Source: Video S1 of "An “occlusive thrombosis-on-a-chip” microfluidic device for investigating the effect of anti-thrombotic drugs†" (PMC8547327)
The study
The authors build microfluidic channels in which human whole blood flows over a prothrombotic patch, image clot formation, and measure flow by weighing the outflow, with the aim of testing antithrombotic drugs.

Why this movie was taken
It is part of the first comparison of channel designs, and shows the straight channel with one inlet and one outlet. Citrated blood from a healthy donor, recalcified just before entry and with no drug stated, is pumped at a set rate (initial shear 1000 per second) over a dried spot of collagen and tissue factor. Green: DiOC6, a lipid dye labelling platelets and leukocytes. Magenta: fluorescent fibrinogen, reporting fibrin. Confocal z-stacks (19 slices, 10x objective) took 2 min each; frames are probably maximum projections. The printed clock runs from 2 to 30 min. The white bar marks the 500 µm channel width. Flow direction is not stated.

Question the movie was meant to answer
How do platelet and fibrin signals in a single channel change over 30 min of flow, and where?

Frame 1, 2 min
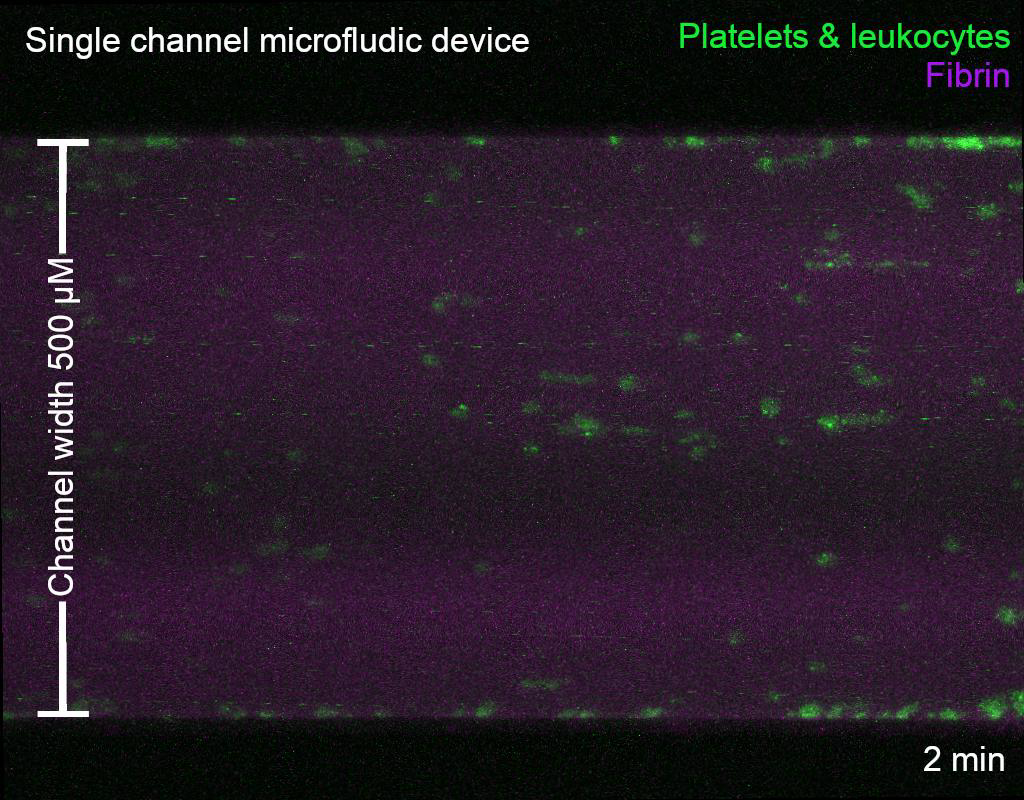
Platelets in flowing whole blood are meeting a wound-like surface of collagen and tissue factor. In arterial-type flow, von Willebrand factor bound to collagen slows platelets through GPIb, then GPVI and integrins activate and anchor them, and released ADP and thromboxane recruit more. Tissue factor with factor VIIa starts coagulation, which recalcification has made possible again; thrombin then activates platelets further and turns fibrinogen into fibrin. Flow opposes this by carrying thrombin away and pulling on aggregates. Because the pump sets the rate, a growing clot should face rising shear for as long as blood has no other route. The movie asks where and when platelets and fibrin build up under these conditions.

At 2 min the system is in early adhesion. DiOC6-labelled cells, probably mostly platelets, form small, separate deposits, several drawn out along the channel axis as flow would align them, while thin streaks are probably cells passing during the scan. Deposits are denser along both side walls, where shear is probably lower near the corners, although viewing a wall edge-on also stacks signal. They are also denser toward one end of the field, perhaps reflecting the patch. Fibrinogen gives a haze without fibres, so it is probably still mostly soluble. The haze already lies in two broad bands along the flow with a dimmer lane between them, so the blood entering is probably not evenly mixed across the channel.

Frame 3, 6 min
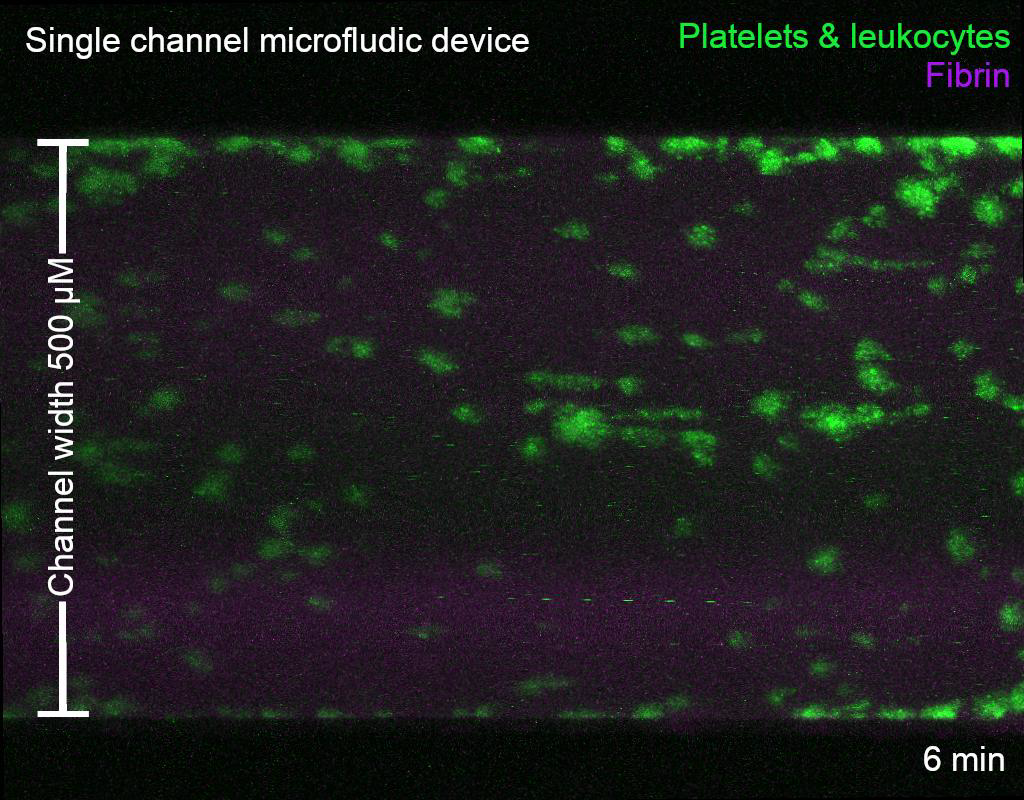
Platelets have moved from first adhesion to growth on established anchors. Most deposits present at 2 min are still in place but larger and brighter, so their attachment withstands the flow, and new small aggregates have appeared between them. Growth looks faster after 4 min, as expected if bound platelets recruit others through ADP, thromboxane and fibrinogen bridges between activated αIIbβ3 integrins, though continuing DiOC6 uptake could add brightness. Several larger aggregates carry thin tails pointing toward the more crowded end, probably downstream, where platelets may collect in the sheltered wake.

Aggregates along one side wall are joining into a nearly continuous band, while the opposite wall lags. Low corner shear or edge-on viewing alone should affect both walls alike, so an uneven patch or flow may contribute. Fibrinogen's haze has faded, most clearly in the half nearer the denser wall, without fibres or bright deposits, so the fading is not evidence of fibrin formation. Platelet accumulation therefore visibly precedes fibrin, perhaps because flow still dilutes thrombin.

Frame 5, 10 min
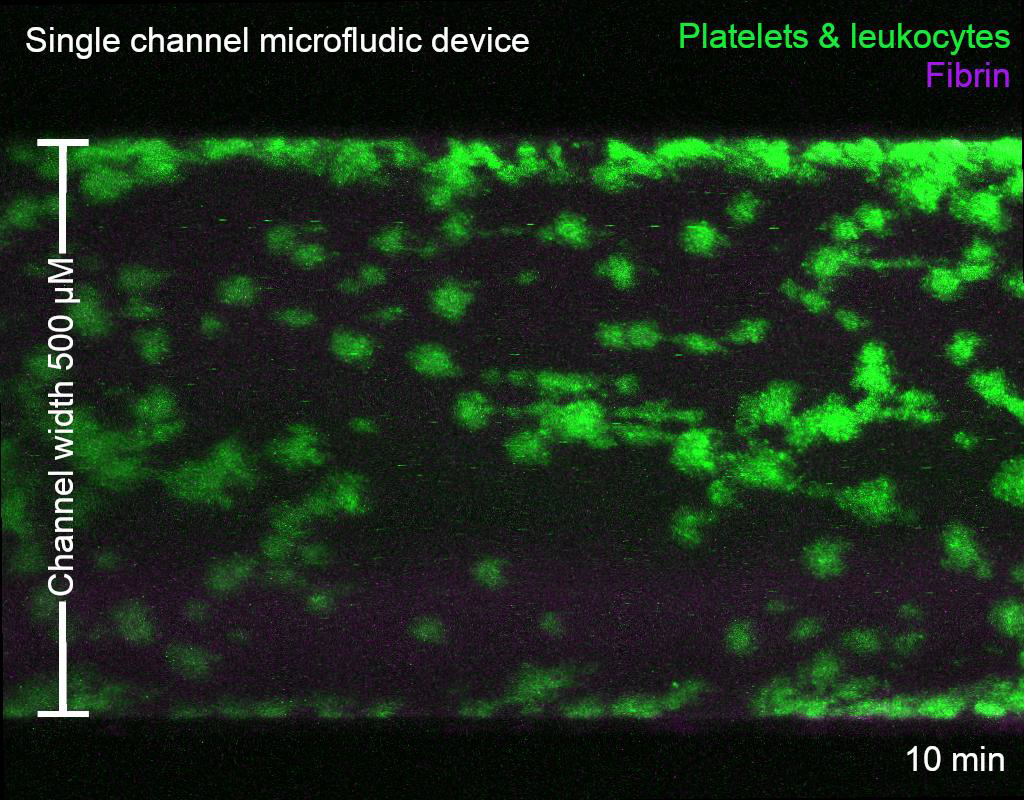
Platelets are now merging neighbouring aggregates into larger thrombi. Most deposits seen at 6 min are still anchored and have widened, with fewer new ones between them. In midchannel near the crowded end, several have joined into a cluster partly across the flow, probably as incoming platelets bind activated platelets already there. The long tails have thickened in places but barely lengthened, so most growth is on established aggregates rather than in their wakes.

The leading wall's band is nearly continuous and spreads inward; the opposite wall is catching up, mainly near the crowded end. Aggregates at the sparser end have also grown into broad clusters, so platelet adhesion is not confined to the crowded end.

Fibrinogen's haze has faded further, but a thin, faint line appears at 10 min along the lagging wall near the crowded end. This is probably the first fibrin, where slow flow retains thrombin: the fibrinogen signal there now exceeds that at the leading wall, although the leading wall's platelets are brighter in DiOC6, so overlap alone is unlikely to explain it. Much of the width remains free of deposits.

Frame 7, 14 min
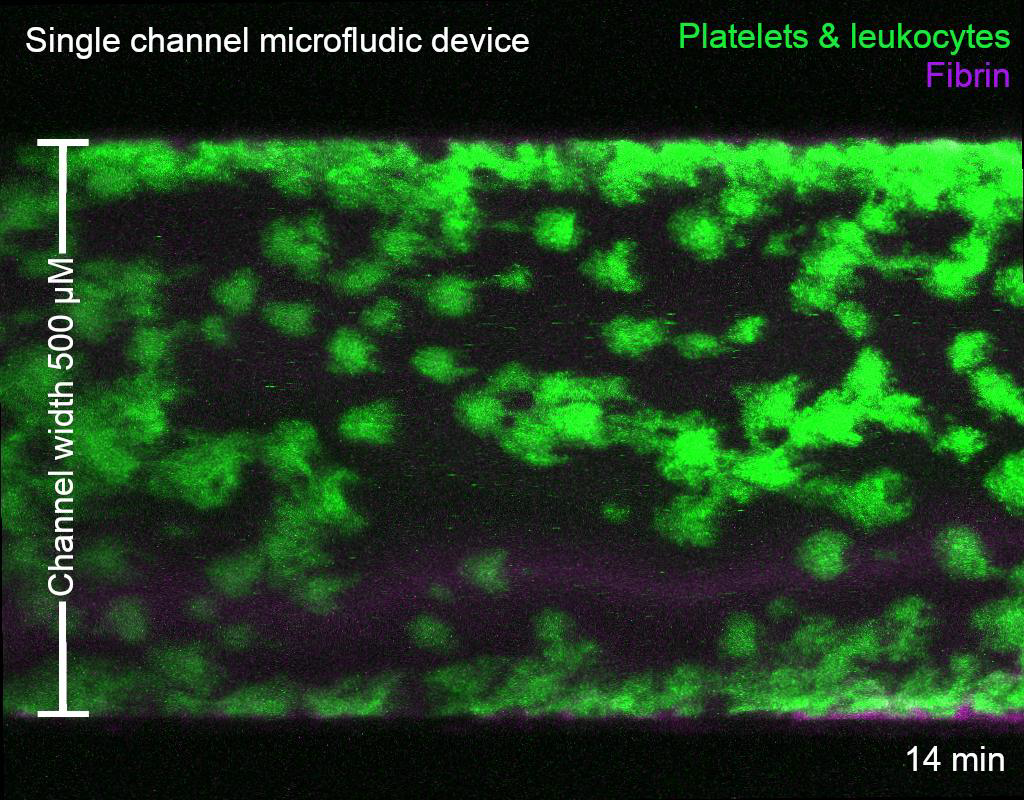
Coagulation now leaves a visible product: the faint fibrinogen line at the lagging wall near the crowded end has become a bright, persistent strip by 12 min and is stronger at 14 min, supporting the earlier reading of first fibrin. It lies at the wall edge of the platelet band, where slow flow and sheltering platelets probably let thrombin accumulate. The thicker platelet band opposite shows a much fainter fibrinogen edge, which strengthens at 14 min along its whole length, so platelet mass alone may not set where fibrin forms.

Platelet thrombi are widening and fusing at a steady pace, covering roughly another tenth of the channel area every two minutes both before and after the strip appears. The new fibrin therefore brings no visible acceleration; thrombin may still be helping ADP and thromboxane, but platelet cover does not report it. The leading band now joins nearby aggregates, the midchannel cluster has filled in, and the lagging wall's platelets spread inward as slanting strands.

Fibrinogen's haze has dimmed over most of the channel, but the band that has run about four-fifths of the way toward the lagging wall since the start persists and now bends around the growing deposits by about 25 µm. This is probably a fibrinogen-rich stream deflected by thrombi, though early fibrin is possible. Streaks of passing cells suggest blood still flows.

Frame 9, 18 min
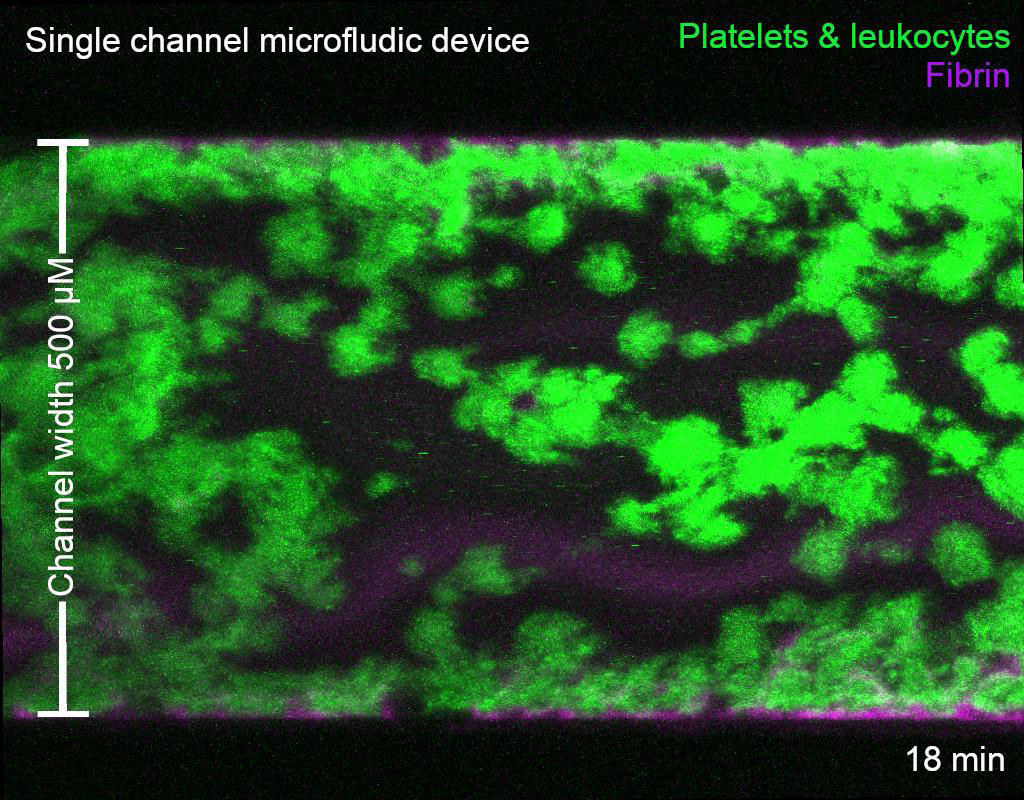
Coagulation is spreading along both channel walls while platelet thrombi crowd the lumen. Fibrin now runs along most of the lagging wall, beyond the crowded end where it began, and reaches into the adjoining platelet layer, probably because packed platelets trap thrombin and supply a procoagulant surface. The leading wall's fibrin edge has also strengthened along its whole length and reaches the inner border of its platelet layer in places. It trails the lagging wall only at the crowded end; elsewhere the two walls gain fibrin together.

Platelet aggregates keep merging: a chain in midchannel has joined a larger thrombus attached toward the leading wall, and clusters at the sparser end have fused. One isolated midchannel aggregate, however, present at 14 min, is gone by 18 min, leaving only small deposits nearby; it probably embolised. With pump-set flow, narrowing lanes should raise the drag on weakly anchored platelets.

The wavy fibrinogen band bends more sharply between growing thrombi, favouring a deflected stream over fixed fibrin, and a fainter second stream runs on the leading-wall side of the midchannel thrombus. Streaking cells show that open lanes still carry blood.

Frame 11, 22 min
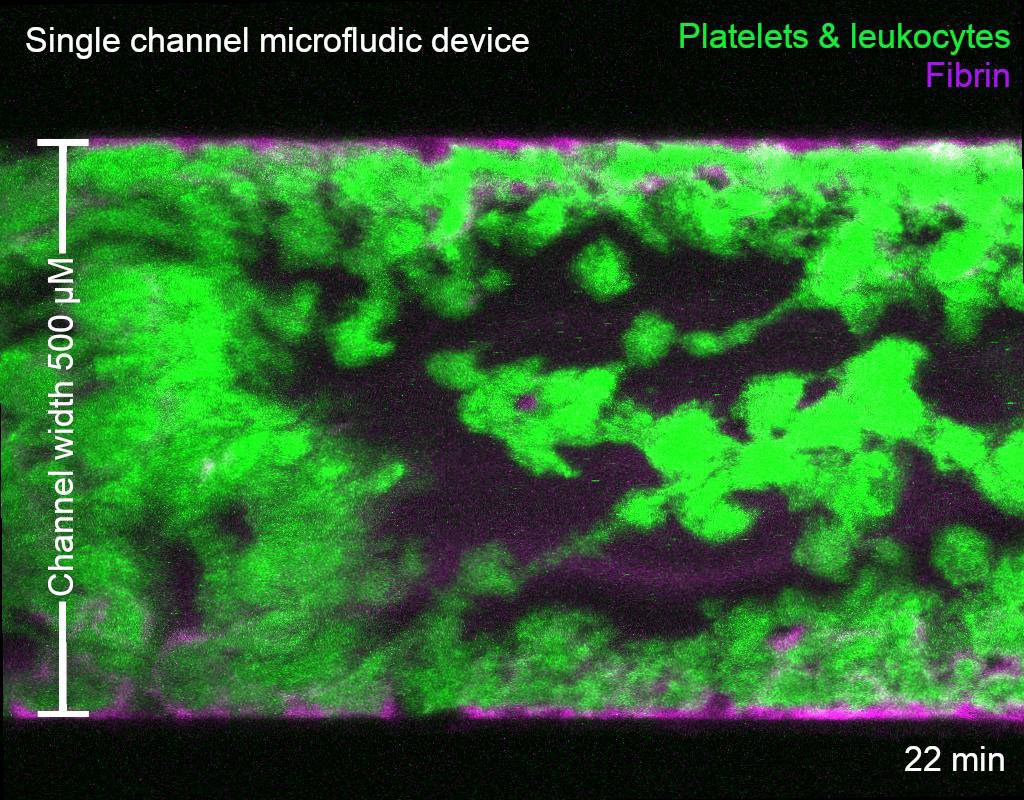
Platelet thrombi are now closing much of the lumen at the formerly sparser end. Growth there is modest until 20 min; by 22 min the clusters have become a brighter mass reaching most of the way between the two wall layers and engulfing a small aggregate beside it. Its front has advanced mostly 60–90 µm toward the crowded end in two minutes, and its texture is swept into curved streaks. Rapid recruitment may combine with the pump pushing a soft, weakly crosslinked mass downstream, if flow runs that way; a projection cannot show whether it fills the channel's height.

The midchannel thrombus is enlarging and filling its gaps within an almost unchanged outline, so growth is visible and contraction is not. A thin platelet strand, barely visible at 18 min, now slants across the lane from it to an aggregate near the lagging wall. Another aggregate, about 50 µm wide at the crowded end, has vanished since 20 min and left an open gap, so it probably embolised.

Fibrin has strengthened along both walls and in pockets within both wall layers, consistent with thrombin retained among platelets. The wavy fibrinogen band has shortened, and haze fills the lanes around the midchannel thrombus, supporting a stream now rerouted. Passing cells are fewer only because the open lanes are smaller; within them they are as frequent as before, so blood still flows.

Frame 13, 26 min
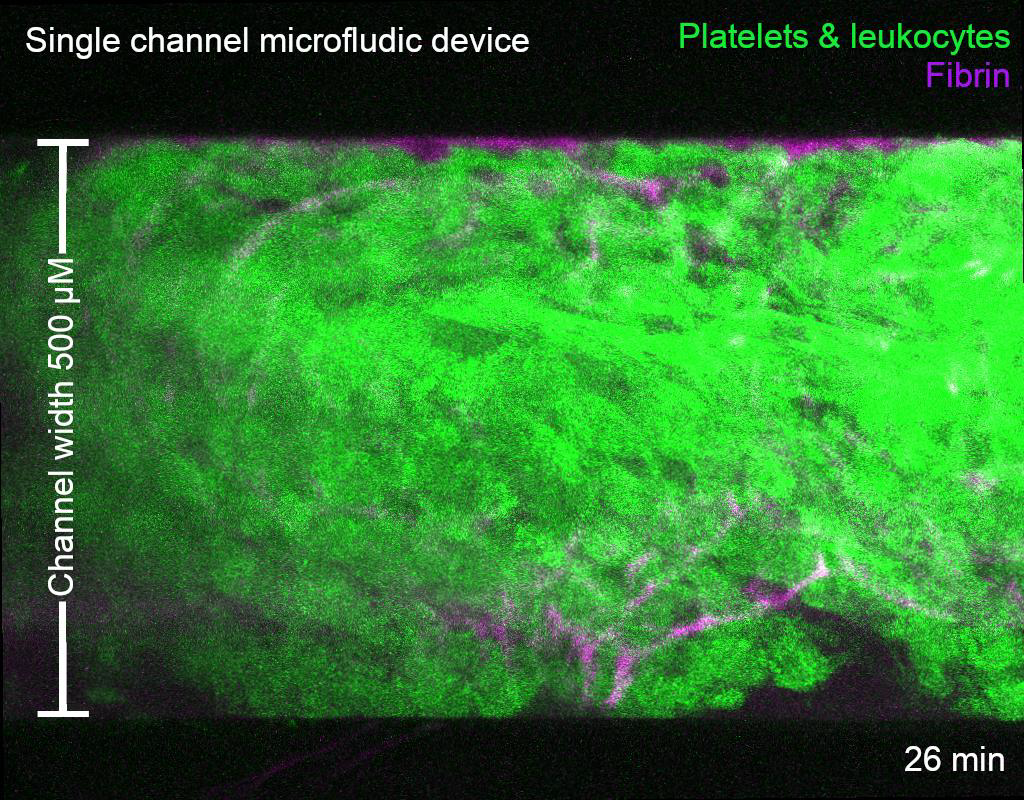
The thrombus first spans the channel, then gives way as a mass. By 24 min, platelets from the formerly sparser end have spread around the midchannel thrombus, which still holds its place and shape, leaving mainly one open lane near the lagging wall. A new fibrin strand up to about 300 µm long now lines that lane's midchannel side, probably because thrombin collects where platelets border slowed blood. By 26 min the anchored thrombi are no longer recognisable. Platelets form a streaked, folded mass, the sparser end has thinned, and the lagging wall has lost its fibrin strip. Bent fibrin strands and arcs lie inside the mass, with a cell-poor gap at that wall, so the lining was probably peeled off and dragged inward.

The pump probably raised pressure behind the near-occlusion until adhesion failed, with fibrin holding the clot together better than it held the wall. Several fibrin features at the leading wall persist, so detachment is uneven. The advance and thinning strengthen the case for flow toward the crowded end. Faint fibrinogen lines outside the lagging wall, absent at 24 min, appear at 26 min as the lining fails; they could mean leakage under pressure, but this is uncertain.

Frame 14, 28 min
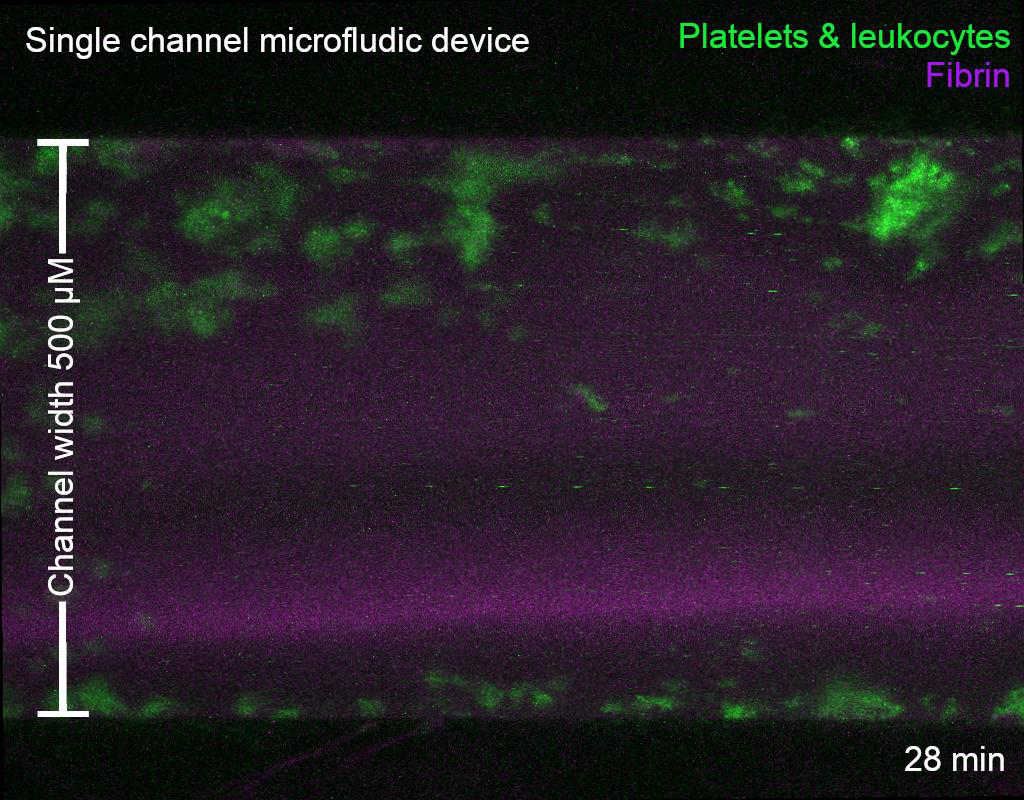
The thrombus has embolised: within about two minutes nearly all the platelet mass left the field, and the lumen reopened. The leading wall's fibrin, which had outlasted the first detachment, has also been almost entirely lost. Fibrin therefore probably bound the clot together without anchoring it strongly enough against pump-driven pressure. With no alternative path for blood, near-occlusion seems to have ended in ejection rather than stable blockage.

Scattered platelet deposits remain along both walls and near the formerly sparser end, with one dense aggregate toward the leading wall. These are probably remnants that tore from the main mass, although some may be new adhesion to re-exposed collagen.

Short, axis-aligned streaks show cells again moving through open blood. Fibrinogen now forms a diffuse haze and a nearly straight band near the lagging wall, strongly supporting a soluble stream that the thrombi had been bending. The faint lines outside that wall persist unchanged, so if leakage occurred, it has not visibly grown.

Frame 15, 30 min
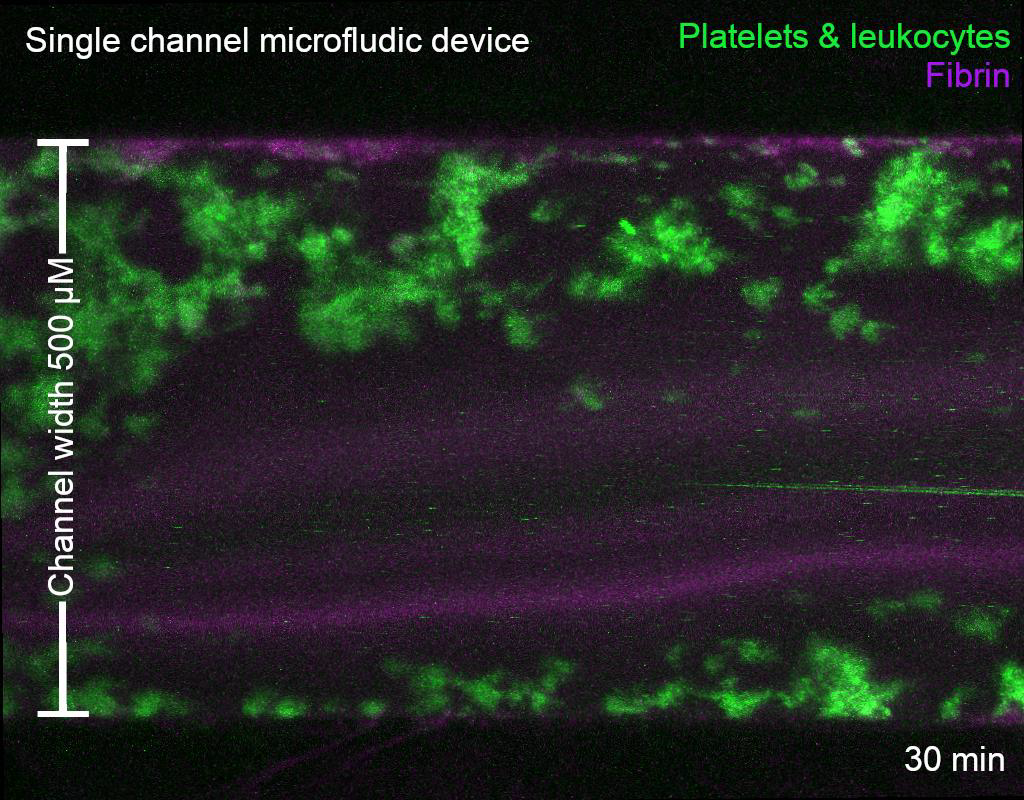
Platelets are rebuilding thrombi on what the embolus left behind. Remnants at both walls have kept their positions but become larger and denser, and those toward the leading wall are fusing into broad clusters, especially at the formerly sparser end. Several small midchannel deposits change little, so the gain is not simply brighter imaging. Regrowth is about twice as fast as the first build-up: from similar starting cover, each zone gains in two minutes what first took about four. The remnants probably supply activated platelets and retained thrombin, although fragments arriving from upstream could contribute.

Fibrin is again bright along the leading wall, thickest near the formerly sparser end and thinner near the crowded end, with a gap between. So little was visible there at 28 min that most of it is probably new, made quickly by thrombin left on the wall or among the remnants. The lagging wall has no comparable strip yet.

The fibrinogen stream has narrowed and bends again, and the broad haze has drawn into a second, fainter band toward midchannel, as expected if regrowing thrombi redirect flow. A thin DiOC6-labelled strand, nearly 300 µm long, starts as a point in midchannel and widens toward the crowded end without fibrin, probably a platelet string trailing downstream. Passing cells show that the lumen remains open. The movie therefore ends with occlusive growth restarting after embolisation, without stable blockage.

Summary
Platelets adhere to collagen and tissue factor, recruit more platelets and shelter coagulation, while pump-driven blood opposes the growing clot. Small platelet deposits at 2 min enlarged on their anchors and merged by 10 min, earliest along one wall. Fibrin came later: a faint line at 10 min became a clear strip by 12 min along the wall with fewer platelets, and both walls carried fibrin by 18 min. This delay probably reflects thrombin needing sheltered, slow-flow pockets. Platelets from the formerly sparser end then closed most of the lumen by 24 min. By 26 min the mass was streaked and folded, with wall fibrin dragged inside it, and by 28 min nearly all of it had left. Pressure probably rose until adhesion failed. It was not measured here, but pressure build-up without a side route is a known cause of thrombi dislodging in single channels (PMC10715692). At 30 min platelets were regrowing on remnants and fibrin was again bright along the leading wall, while passing cells showed open lanes.

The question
The movie answers this clearly for this one channel, and partly for the design in general. Platelet signal rises from scattered deposits (2 min) through wall bands and midchannel aggregates (10, 18 min) to about nine-tenths of the area (24–26 min), falls to about a twentieth at 28 min and partly recovers at 30 min. Fibrin lags by roughly 10 min, is mainly at the side walls (12–22 min), also lines the last open lane at 24 min, appears within the displaced mass at 26 min, is lost from the walls at 28 min and returns at the leading wall at 30 min. In the study's companion movie of the pressure-relief design, platelets cover about three-quarters of the area by 16 min and stay in place to 30 min while fibrin builds, so ejection is not inevitable when blood has another route. The diffuse bands here are probably soluble fibrinogen and should not be counted as fibrin. Projections cannot prove full-height occlusion, and one run of each design cannot show reproducibility.

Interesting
First, fibrinogen-rich streams stay separate from the first frame, bend around thrombi (14–22 min) and return to the same lanes after ejection (28 min). The companion movie shows no such bands at 2 min. Blood, label and calcium may be incompletely mixed in this run, making coagulation uneven across the width. I am fairly confident of streams, but unsure of their cause. Add an inert tracer to the calcium solution, or a mixer upstream.

Second, clear fibrin first appeared beside the thinner platelet layer, but only at the crowded end; elsewhere both walls gained it together by 16–18 min. Local thrombin, tissue factor or fibrinogen supply may therefore matter more than platelet mass. Confidence is moderate: DiOC6 overlap adds too little signal to explain the strip, but this is one channel. Image a thrombin sensor and labelled tissue factor, and swap the inlet streams.

Third, fibrin strands moved with the failing clot (26 min), and platelets regrew at about twice their first rate after its loss (28–30 min). Fibrin may hold the clot together better than it holds the wall, while residues speed regrowth. Detachment is clear; the mechanism is a guess. Record pressure with faster imaging, vary fibrin crosslinking with a factor XIIIa inhibitor, and add a thrombin inhibitor after ejection.

